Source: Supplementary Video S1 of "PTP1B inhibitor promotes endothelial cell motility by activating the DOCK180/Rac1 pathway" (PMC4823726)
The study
The authors use small-molecule inhibitors of the protein tyrosine phosphatase PTP1B on cultured human endothelial cells and test adhesion, spreading and migration, and the signalling behind them.

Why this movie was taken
It is the untreated control of a pair; the companion movie shows cells given the PTP1B inhibitor PTPI22. The cells are TIME cells (telomerase-immortalized human microvascular endothelial cells). According to the methods, cells were pretreated for 1 h with inhibitor or vehicle, harvested, resuspended in serum-free medium, seeded in 6-well plates at 100,000 cells per well and allowed to adhere for 3 min, then recorded for 20 min. Single panel, phase contrast light microscopy with a digital camera; no fluorescent marker, so any colour tint is not a signal. The file has 445 frames; the frame interval is not stated, and no clock or scale bar is visible in the first and last frames. The coating of the wells is not stated for this recording.

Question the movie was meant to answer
How do the shape and size of untreated endothelial cells behave over time after seeding, as a baseline for comparison with treated cells?

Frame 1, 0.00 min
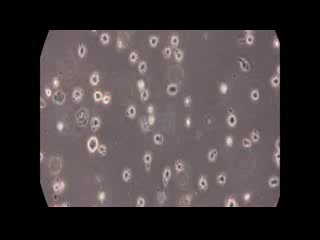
These are human microvascular endothelial cells (TIME) that have just been detached and reseeded, and they now have to rebuild their attachment to a surface. In a vessel, such cells lie flat as a thin lining; detachment strips their adhesions, and cortical actomyosin tension rounds them up. In spreading cells generally, integrins bind matrix and cluster, FAK and Src family kinases start tyrosine phosphorylation, and Rac- and Arp2/3-driven actin pushes out a thin lamella while Rho-driven contraction resists. PTP1B removes phosphates from tyrosines in this circuit, so inhibiting it could shift that balance; this recording, with the phosphatase left active, sets the baseline for shape and size.

At this point, a few minutes after seeding, most cells are still round and thick, as their bright phase halos around dark centres show, and they sit singly or in small groups without forming a sheet. Several carry small rounded bumps at the edge, probably blebs where the membrane bulges from a contractile cortex. A few are already broader, with weak halos and visible internal detail, which suggests early flattening, although damaged cells can look similar. The blurred bright bodies are probably cells still above the focal plane, not yet settled, so attachment is not synchronous.

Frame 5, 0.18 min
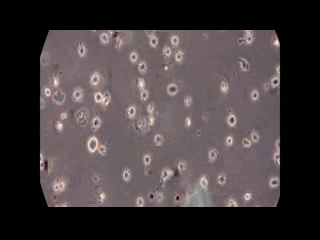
The population is still settling and making first contacts, and over these roughly 11 seconds there is no clear spreading. Most of the rounded cells keep their positions and thick, bright-haloed outlines, so they are resting on the surface and perhaps already weakly held. In spreading cells generally, early integrin bonds can form within seconds, but building an actin-driven lamella usually takes minutes.

What does change is the unsettled group: several blurred, bright bodies sharpen into rings with dark centres or visible internal texture. They are probably sinking into the focal plane, which would fit the earlier reading of unsynchronised attachment, though a small focus shift could contribute. Two small bright bodies also appear in previously empty spots, perhaps late arrivals or cell fragments.

The broad, granular cell near the centre looks larger and one tailed cell looks distorted, but block-like image faults appear around them, so neither counts as spreading or retraction yet.

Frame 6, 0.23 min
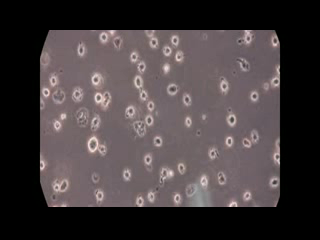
Settling, not spreading, still dominates: more of the suspended cells have reached the surface layer, where integrins can begin to engage. Several blurred bright bodies are now sharp ovals with dark centres, including the upper cell of the central chain and the cell beside the granular one. Many cells now lie in one focal plane, but they remain compact and haloed, so cortical tension probably still holds them round. About three seconds is too short to build a broad lamella. The block faults have also cleared in this step, so some of this apparent change may have accumulated earlier.

The central granular cell now has a clear, lobed boundary; its earlier apparent enlargement was at least partly an image fault. Its low halo still fits either early flattening or damage. Above the chain, the small bright body noted earlier now looks cell-sized but remains blurred, which favours a late-settling cell over a fragment.

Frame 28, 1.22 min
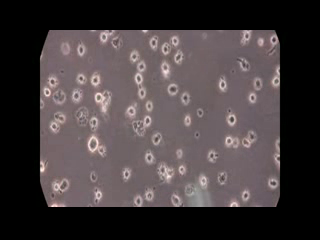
Attachment is now visibly separating held cells from free ones. Suspended TIME cells sweep past in a shared direction, probably carried by residual flow in the medium, while most settled cells barely move, as expected if their first integrin bonds resist that drag. One blurred cell slid past a settled neighbour and came to rest beside it with a dark centre and a bumpy rim. Others stopped against occupied spots, including the lower end of the pair left of the chain, perhaps caught by cell–cell contact. The bright body above the chain resolved into a ring within seconds, confirming a late-settling cell.

Shape change is starting in a few settled cells: the one below the central granular cell went from round to elongated with dark-edged bumps, and two near the top became knobbly. Cortical tension is probably driving blebs as adhesion begins, since no broad lamella is clear and most cells remain compact and haloed.

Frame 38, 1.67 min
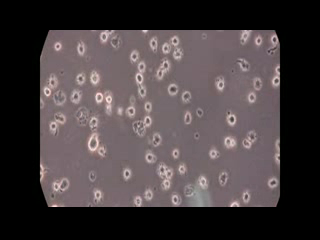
Suspended cells are still landing, while settled cells reshape without gaining much area. A bright smear beneath one cell right of the chain resolved into a separate ringed cell touching its neighbour, so it was not a protrusion. The same happened beside the lower cluster. New arrivals drifted slightly in a shared direction as they sharpened, whereas settled cells held position, consistent with residual flow and early adhesion. Cells landing against others form small groups, though contact alone does not show that cadherin junctions have formed.

The cell below the central granular one lengthened, then became shorter and bumpier, so its earlier elongation was not steady spreading. A cell near the top also became broader and knobbly, and the large bright cell went from oval to teardrop-shaped. Probably, local pressure and cortical contraction push blebs out and pull them back while actin has yet to build a stable lamella. The broad granular cells barely enlarged, so whether they are flattening or damaged remains unresolved.

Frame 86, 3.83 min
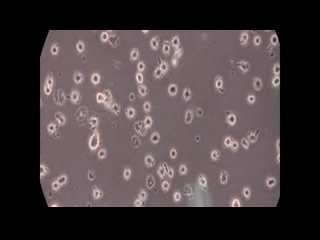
The settled cells are still struggling against their own cortical tension: their surfaces keep changing while their footprints do not grow. Several push out dark, finger-like projections. The pair beside the chain has one from about 2.3 min, still long at 3.83 min, and others appear on a cell at the right and in the lower cluster. The long one at the upper right edge breaks into beads, and one bead separates and stays behind as a small dark body. Beading and varied fates fit elongated blebs driven by internal pressure. However, a finger lasting over a minute outlives typical blebs, whose cycle averages about 30 seconds in freshly plated stem cells (PMC6414319), so actin-supported protrusions cannot be excluded.

Other cells smooth out: one to the left of the chain changes from knobbly to a round ring, and the one below the central granular cell rounds up again. Blebbing is therefore reversible here, and haloed cells remain thick.

Settling continues too. Two weakly haloed cells settled in gaps near the central granular cell and lower cluster, and another drifted in to stop against the upper group. Two touching cells at the right moved slightly apart, so their contact is not yet firm.

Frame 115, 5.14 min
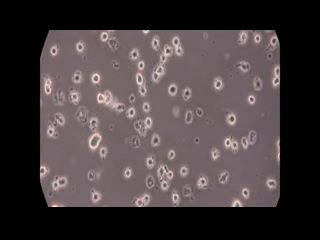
The cells are still cycling through bulge and retraction, without a general gain in spread area. The finger on the pair beside the chain shortens and is gone within about 40 seconds, and the projection below a cell at the right also disappears, leaving a round, haloed body. This quick reversal fits pressure-driven blebs being pulled back as a contractile actin cortex reforms beneath the membrane, though retracting actin-based protrusions remain possible. The large teardrop cell shortens and gains a notch, while a cell near the lower right becomes pinched and knobbly.

One cell behaves differently: as it loses its finger, the cell beside the right-hand oval becomes broader, with a weak halo and visible internal texture. It may be starting to flatten, but damage could look the same.

Settling also continues. The blurred cell below the upper group moves toward the pair and sharpens into a ring, nearly linking the two groups, while another blurred body appears in the open centre.

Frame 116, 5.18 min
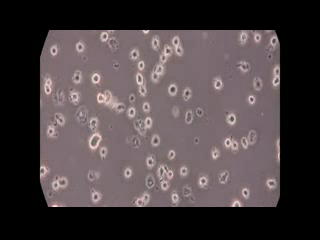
The cells hold their attached, rounded state over these two to three seconds, with no general gain in spread area, as expected for an interval too short to build a lamella. The clearest difference is in a cell toward the lower right, which loses most of its wide, bumpy rim and becomes a compact, bright-haloed ring with only small dark bumps left on its lower side. This direction fits blebs being drawn back by cortical actomyosin. However, bleb retraction in other cells usually takes tens of seconds, so a jump this abrupt probably also includes a delayed compression update, and its speed should not be read as a contraction rate.

The pinched neighbour looks slightly smoother but stays elongated. The cell beside the right-hand oval keeps its broad outline, weak halo and internal texture, so its change was not a momentary bulge, though early flattening and damage remain equally possible. The body in the open centre is still blurred, probably not yet settled.

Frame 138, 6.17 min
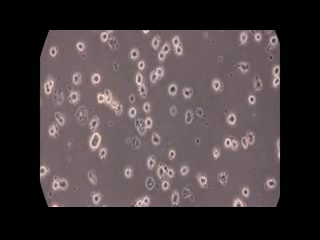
The cells are still in contractile bulging, with no general gain in spread area over this minute. The broad cell beside the right-hand oval draws in to a smaller, more haloed body against its neighbour. Its earlier broadening was therefore reversible, which weakens the early-flattening reading and also argues against lytic damage. The pinched cell toward the lower right gradually rounds up but stays bumpy, while the compact ring beside it lengthens again, and the large cell loses its notch to become a smooth oval. Such opposite changes in neighbours fit each cell's cortex locally yielding and re-contracting, probably through actomyosin, rather than a shared signal to spread.

Cell–cell contacts remain weak. Two cells in the upper group shift together, widening the gaps to the pairs on either side, so the near-link noted earlier did not hold. They may be only loosely attached, moved by residual flow or by each other.

The blurred body in the open centre sharpens into a small, weakly haloed ring, so it has probably settled.

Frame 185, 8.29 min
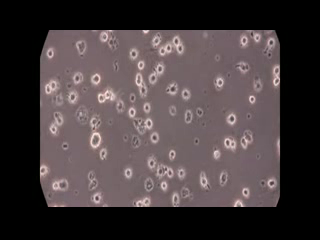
Cell contacts are proving weaker than some cells' hold on the surface. The bright left-hand chain, separate from the vertical central chain that stays together, remains joined until about 7.7 min and then parts within about 10 seconds. Its lower cell stays in place as a weakly haloed oval, while its middle cell draws up against the bright upper cells and blurs, probably partly lifted out of focus. Recoil of a stretched cell–cell link, perhaps driven by actomyosin tension, would explain such a slow hold and sudden release, though residual flow could contribute. The pair beside the central chain also moves apart, so mature cadherin junctions are unlikely in either group.

Blebbing continues out of step: one central cell turns from smooth to knobbly as its neighbour smooths, and the lower-right cell keeps lengthening with a dark finger. One cell at the upper left differs: it goes from a bright ring to a broader, less haloed, triangular outline, and this persists for nearly two minutes. This may be early flattening, or a large bleb not yet retracted. The population remains mostly rounded.

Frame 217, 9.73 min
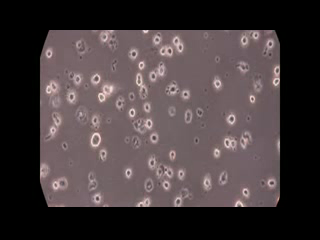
The cells are still cycling through blebbing, and several changes that looked like elongation or flattening have reversed. The lower-right cell loses its finger and shortens to a bumpy oval by about 9 min. The upper-left cell gives up its triangular outline for a small ring beside a broad, weakly haloed bulge, so my early-flattening reading weakens and a large bleb is more likely. The knobbly cell above the large oval one smooths, while the lower cell of the left-hand pair pushes out a long dark finger from about 9 min as its body shrinks. Cytoplasm is probably being squeezed by cortical actomyosin into a weak patch of cortex, though an actin-built protrusion is possible.

The bright upper cells of the former chain hold together until 9.0 min, then one jerks away with its blurred partner within about 13 seconds, while the lower one stays put. This again suggests uneven surface grip, with stored tension or flow as possible drivers.

A cell at the left edge broadens and dims: flattening, bulging or damage. The population remains rounded.

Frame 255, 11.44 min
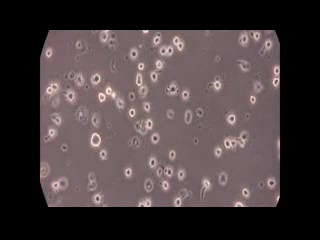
The cells keep extending and retracting fingers without a general gain in spread area. The lower-right cell, which had lost its finger, sends out another from about 10.3 min; it lengthens over a minute to exceed the cell body, which becomes more compact and haloed. Its volume may be moving into a pressure-driven bleb with a constricted neck, though actin-driven extension is possible. Short fingers also appear on two other cells, while the left-hand pair's finger shortens. Meanwhile the cell below the central ring and bright peanut-shaped cell changes from knobbly to smooth, fitting cortical reassembly.

The blurred partner in the former chain swings around its bright neighbour, then reaches back toward the chain's stationary lower cell by 11.4 min. It is probably loosely tethered above the surface, so recoil alone no longer explains the earlier separation; flow may contribute.

A cell at the lower left edge now shows a thin rim around an inner body, perhaps an early all-round lamella, although a broad bleb could look similar.

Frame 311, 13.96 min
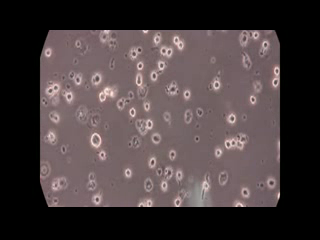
The cells are still mainly blebbing, but a few now lose their halo and hold a broader outline. The cell above the large bright oval fades steadily from about 12 min into a wide, textured outline like its granular neighbour, and the one below the peanut-shaped cell also broadens and dims. More slowly, several smooth round cells dim and widen by roughly a tenth in diameter, including the one just above the former chain's bright cells and the one below the central granular cell. Other round cells stay sharp and bright, so focus is not the cause. Thinning by early flattening would do this, but so would swelling or membrane damage. The cell at the lower left edge keeps its rim without clear growth.

The former chain's lower cell broadens, then by about 12.6 min has a dark finger reaching a small neighbour while its own body shrinks; the finger then becomes beaded and shorter. This fits cytoplasm forced into a bleb, then pinched by returning cortex. The lower-right cell keeps its finger and adds a bulge opposite. A finger held for over three minutes far outlasts the roughly 30-second bleb cycle of freshly plated stem cells (PMC6414319), so something, perhaps actin, may be stabilising it.

The blurred partner lost its reach toward the lower cell by 11.9 min and stays with the bright cells, which supports loose tethering.

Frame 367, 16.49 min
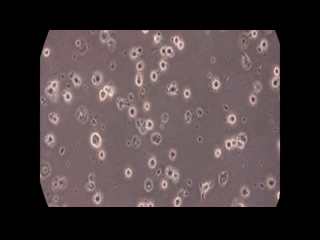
Cells that lost their halo now part into two fates. The wide, dim cell above the large bright oval collapses to a small dark remnant within about half a minute, and the one below the peanut-shaped cell loses its broad outline more gradually, leaving a faint small body. Losing both halo and outline favours membrane damage, perhaps from detachment stress, though a dye test would be needed to confirm it. The older granular cell persists unchanged.

Other cells widen without failing. The cell just above the former chain's bright cells and the one below the central granular cell reach roughly one and a half times their area at 13.7 min, with a thin, dim rim growing around a darker body. Slow all-round growth fits early isotropic spreading, where actin pushes the edge out in every direction. Swelling remains possible, especially in the second cell, whose interior turns granular.

The lower-right cell still has both projections near 15.8 min. Its upper one then shortens while the lower one persists, and new bumps make the body wider and angular. Returning cytoplasm could widen it, or actin-driven anchoring may be starting; about a minute is too short to tell. Nearby, a cell loses its finger and draws against its bumpy neighbour, perhaps through contact or loose grip. The lower-left rim does not advance, and many cells remain rounded.

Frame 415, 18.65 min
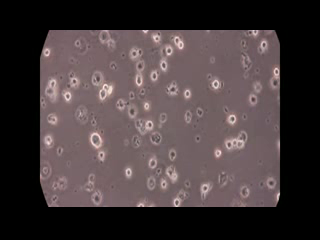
More cells now lose their halo and widen, while others stay contracted. The round cell next to the former chain's lower cell broadens and dims from about 16.5 min, its radius growing by about a third. The top cell of the central chain, one at the right and one near the lower left edge change in the same direction, each with a dim rim around a dark body. Neighbouring round cells keep sharp, bright halos. None of these four collapses here, so early all-round spreading is at least as likely as swelling. It remains unproven, because damaged cells also dim. One cell of the upper pair instead shrinks to a faint remnant, and the dim oval near the lower-right cell becomes fainter with a broken outline, which favours membrane damage in both.

Contraction still wins elsewhere. The lower-right cell draws in its side arms and returns to a round, haloed body with one broader tail, so its angular widening was not lasting anchorage. The former chain's lower cell smooths near 17.6 min, then turns knobbly again, consistent with renewed cortical yielding. The chain's blurred partner shifts but stays with the bright cells, probably loosely tethered. The lower-left rim has not grown.

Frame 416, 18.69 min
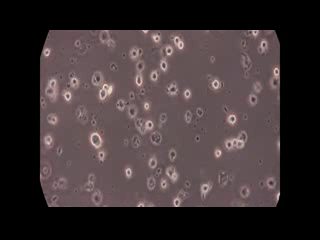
The cells hold their rounded or blebbing state over these two to three seconds, with no new spreading or detachment. The lower-right cell keeps its compact, haloed body and broad tail, and the former chain's bright cells stay clustered, so cortical tension and weak cell–cell tethering still account for the scene. The interval is too short to show lamella growth.

The only differences are in the faintest cells. The pale granular cell above the large bright oval looks narrower with a less complete border, and the broad, weak outline beside the small ring at the upper left breaks into partial arcs. Further loss of membrane integrity in already damaged cells could do this, but the whole field darkens and is redrawn at the same step, so some of the change may have built up earlier or be a compression effect. I would not count either as a collapse unless it persists.

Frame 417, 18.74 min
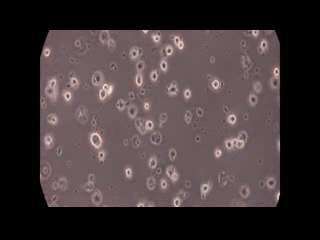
The cells do not visibly change state over these roughly three seconds. The former chain's bright cells keep their clustered arrangement, the large oval stays smooth and strongly haloed, and the lower-right cell holds its compact body and broad tail. Their cortices are therefore neither visibly yielding nor recovering at this moment, which is unsurprising, since blebs here have mostly grown and retracted over tens of seconds or longer, and a lamella would need minutes.

The two faint cells I flagged also hold. The pale granular cell above the large oval keeps a weak but traceable border around its internal texture, so it has not collapsed like its former neighbour. The broad outline at the upper left remains only partial arcs, which still allows membrane damage. The whole field changes brightness again at this step, so slight differences in such low-contrast cells cannot show whether they are losing integrity.

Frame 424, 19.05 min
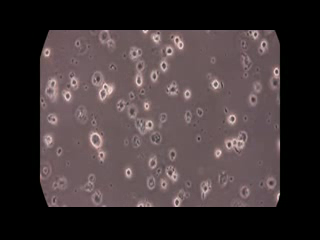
Contractile blebbing is still under way after about 19 minutes, with local outgrowths in several cells. The lower-right cell, which had rounded up, loses much of its halo and becomes bumpier, with a side arm beside its upper edge while the tail below persists. The upper cell of the lower central pair goes from fairly smooth to knobbly. A dark finger appears beneath the right-hand cluster at about 18.8 min and lengthens step by step over roughly 15 seconds. Growth on this scale fits cytoplasm being pushed through weak spots in the actomyosin cortex, so the lower-right cell's rounding was another phase of its cycle.

The broad outline at the upper left is again a nearly complete ring, so its earlier break into arcs was probably an imaging effect, not membrane failure. The pale granular cell above the large oval also persists without collapsing. The cells that had widened keep their dim rims, and the former chain's bright cells stay clustered.

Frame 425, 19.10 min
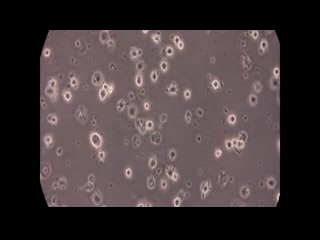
The cells hold their state over these roughly three seconds, with no visible spreading, detachment or collapse. The outgrowths noted last time persist: the lower-right cell keeps its side arm and tail, the upper cell of the lower central pair stays knobbly, and the finger beneath the right-hand cluster remains. They were therefore real shape changes and not single-frame artefacts. Their persistence fits blebs that the actomyosin cortex has not yet drawn back.

The one possible difference is in a haloed cell near the left edge, whose centre looks darker and whose lower bump looks more distinct. A small bleb or a slight change in cell height could do this, but the shift is too small to separate from compression. The pale granular cell keeps its outline and internal texture, so it shows no further loss of integrity, and the large oval and the former chain's bright cells are unchanged.

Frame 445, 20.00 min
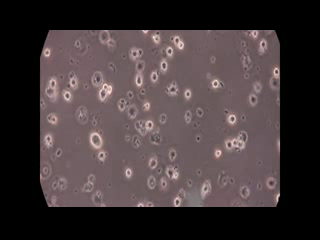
The cells end the recording in a mixed state: some still cycle through blebs, while others hold a wider, dimmer outline. The finger beneath the right-hand cluster withdraws to small knobs at about 19.4 min, roughly 35 seconds after it appeared. That is close to the 30-second bleb cycle of freshly plated stem cells (PMC6414319) and supports a pressure-driven bleb drawn back as actomyosin cortex re-forms. The lower-right cell draws in its side arm and bumps to become a tapered oval; this could be early polarisation, but earlier angular shapes reversed.

Neighbours are out of phase. The upper cell of the lower central pair extends a thin dark finger by about 19.4 min, which then shortens into beads, while a small round cell near the centre turns knobbly from about 19.8 min.

The cells beside and above the former chain keep their wide rims around dark bodies, as early all-round spreading would. The widened cell near the lower left edge becomes granular and loses part of its border, which favours damage there.

A faint small body drifts against a dark granular cell and stays, probably a fragment. The former chain's blurred partner sharpens, perhaps settling closer to the surface. The baseline is thus attachment with reversible blebbing, and lasting widening in only a subset.

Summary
Reseeded endothelial cells must grip the surface through integrins and then push out actin lamellae against actomyosin tension that keeps them round. Here settling dominated the first minutes: blurred suspended cells came into focus, and by 1.22 min settled cells mostly held position while free cells drifted past. From about 1 min, cells became knobbly or grew dark fingers, prominent by 3.83 min. Many outgrowths retracted within tens of seconds to minutes and neighbours were out of phase, which fits blebs driven by internal pressure and withdrawn as cortex re-forms, although the molecules were not imaged. Some fingers lasted minutes, longer than typical blebs. Some groups separated, including the bright left-hand chain at about 7.8 min, so their contacts were weak. From about 12 min individual cells lost their halo. A few then collapsed or faded, suggesting damage. Others slowly widened all round and held a dim rim to 20 min, which fits early isotropic spreading, though swelling is not excluded. The lower-right cell extended, rounded and tapered repeatedly without lasting spreading.

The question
Partly answered. Untreated cells attach, and for the first 12 min they stay small and rounded with reversible changes in outline. Later they diverge. Of 20 isolated cells followed from 3.83 to 20.00 min, at least eight lost much of their halo and their outlines grew roughly 1.3- to 2-fold in area, while about half stayed the same size or became more compact. The share of the field covered by cells therefore stayed nearly constant, at about 30% from 5 min onward. In the companion treated movie the same measure rose from about 30% to 35%, and wide rims are more common, but this is one field per condition. For comparison, fibroblasts and cancer cells in other work enlarge 2–4 times in the first 10 min of spreading (PMC6310885), so spreading here is slow and partial. Phase contrast cannot separate flattening from swelling in each cell, there is no scale bar, the times are inferred, and halo-based outlines are approximate.

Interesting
First, blebbing persists after attachment, with neighbours cycling independently (3.83 to 20.00 min). Adhesion may not yet have relaxed cortical contractility; in freshly plated stem cells, laminin–integrin signalling shuts such blebbing down (PMC6414319). I am confident of the reversible outgrowths, moderately of blebs, and less so for the long-lived fingers. Image membrane and F-actin reporters, with a myosin or ROCK inhibitor.

Second, cells that lose their halo diverge: some collapse by 16.49 min, while others widen slowly around a dark body and persist, such as the cell above the former chain's bright cluster. Loss of halo may mix spreading with detachment damage, biasing measured areas. I am fairly sure of the different fates, less of the cause. Add a membrane-impermeant dye and image footprints by interference reflection or TIRF.

Third, small dark bodies between cells become more numerous, with partial counts of 2–7 up to 9.73 min and 8–17 after 11 min. At least one is a bead left by a breaking finger (1.67 to 3.83 min), so some may be pinched-off blebs; others could be remnants of dying cells or settling debris. Confidence is moderate for the increase and low for the origins. Label membranes before seeding, track each body's origin, and stain with annexin V.

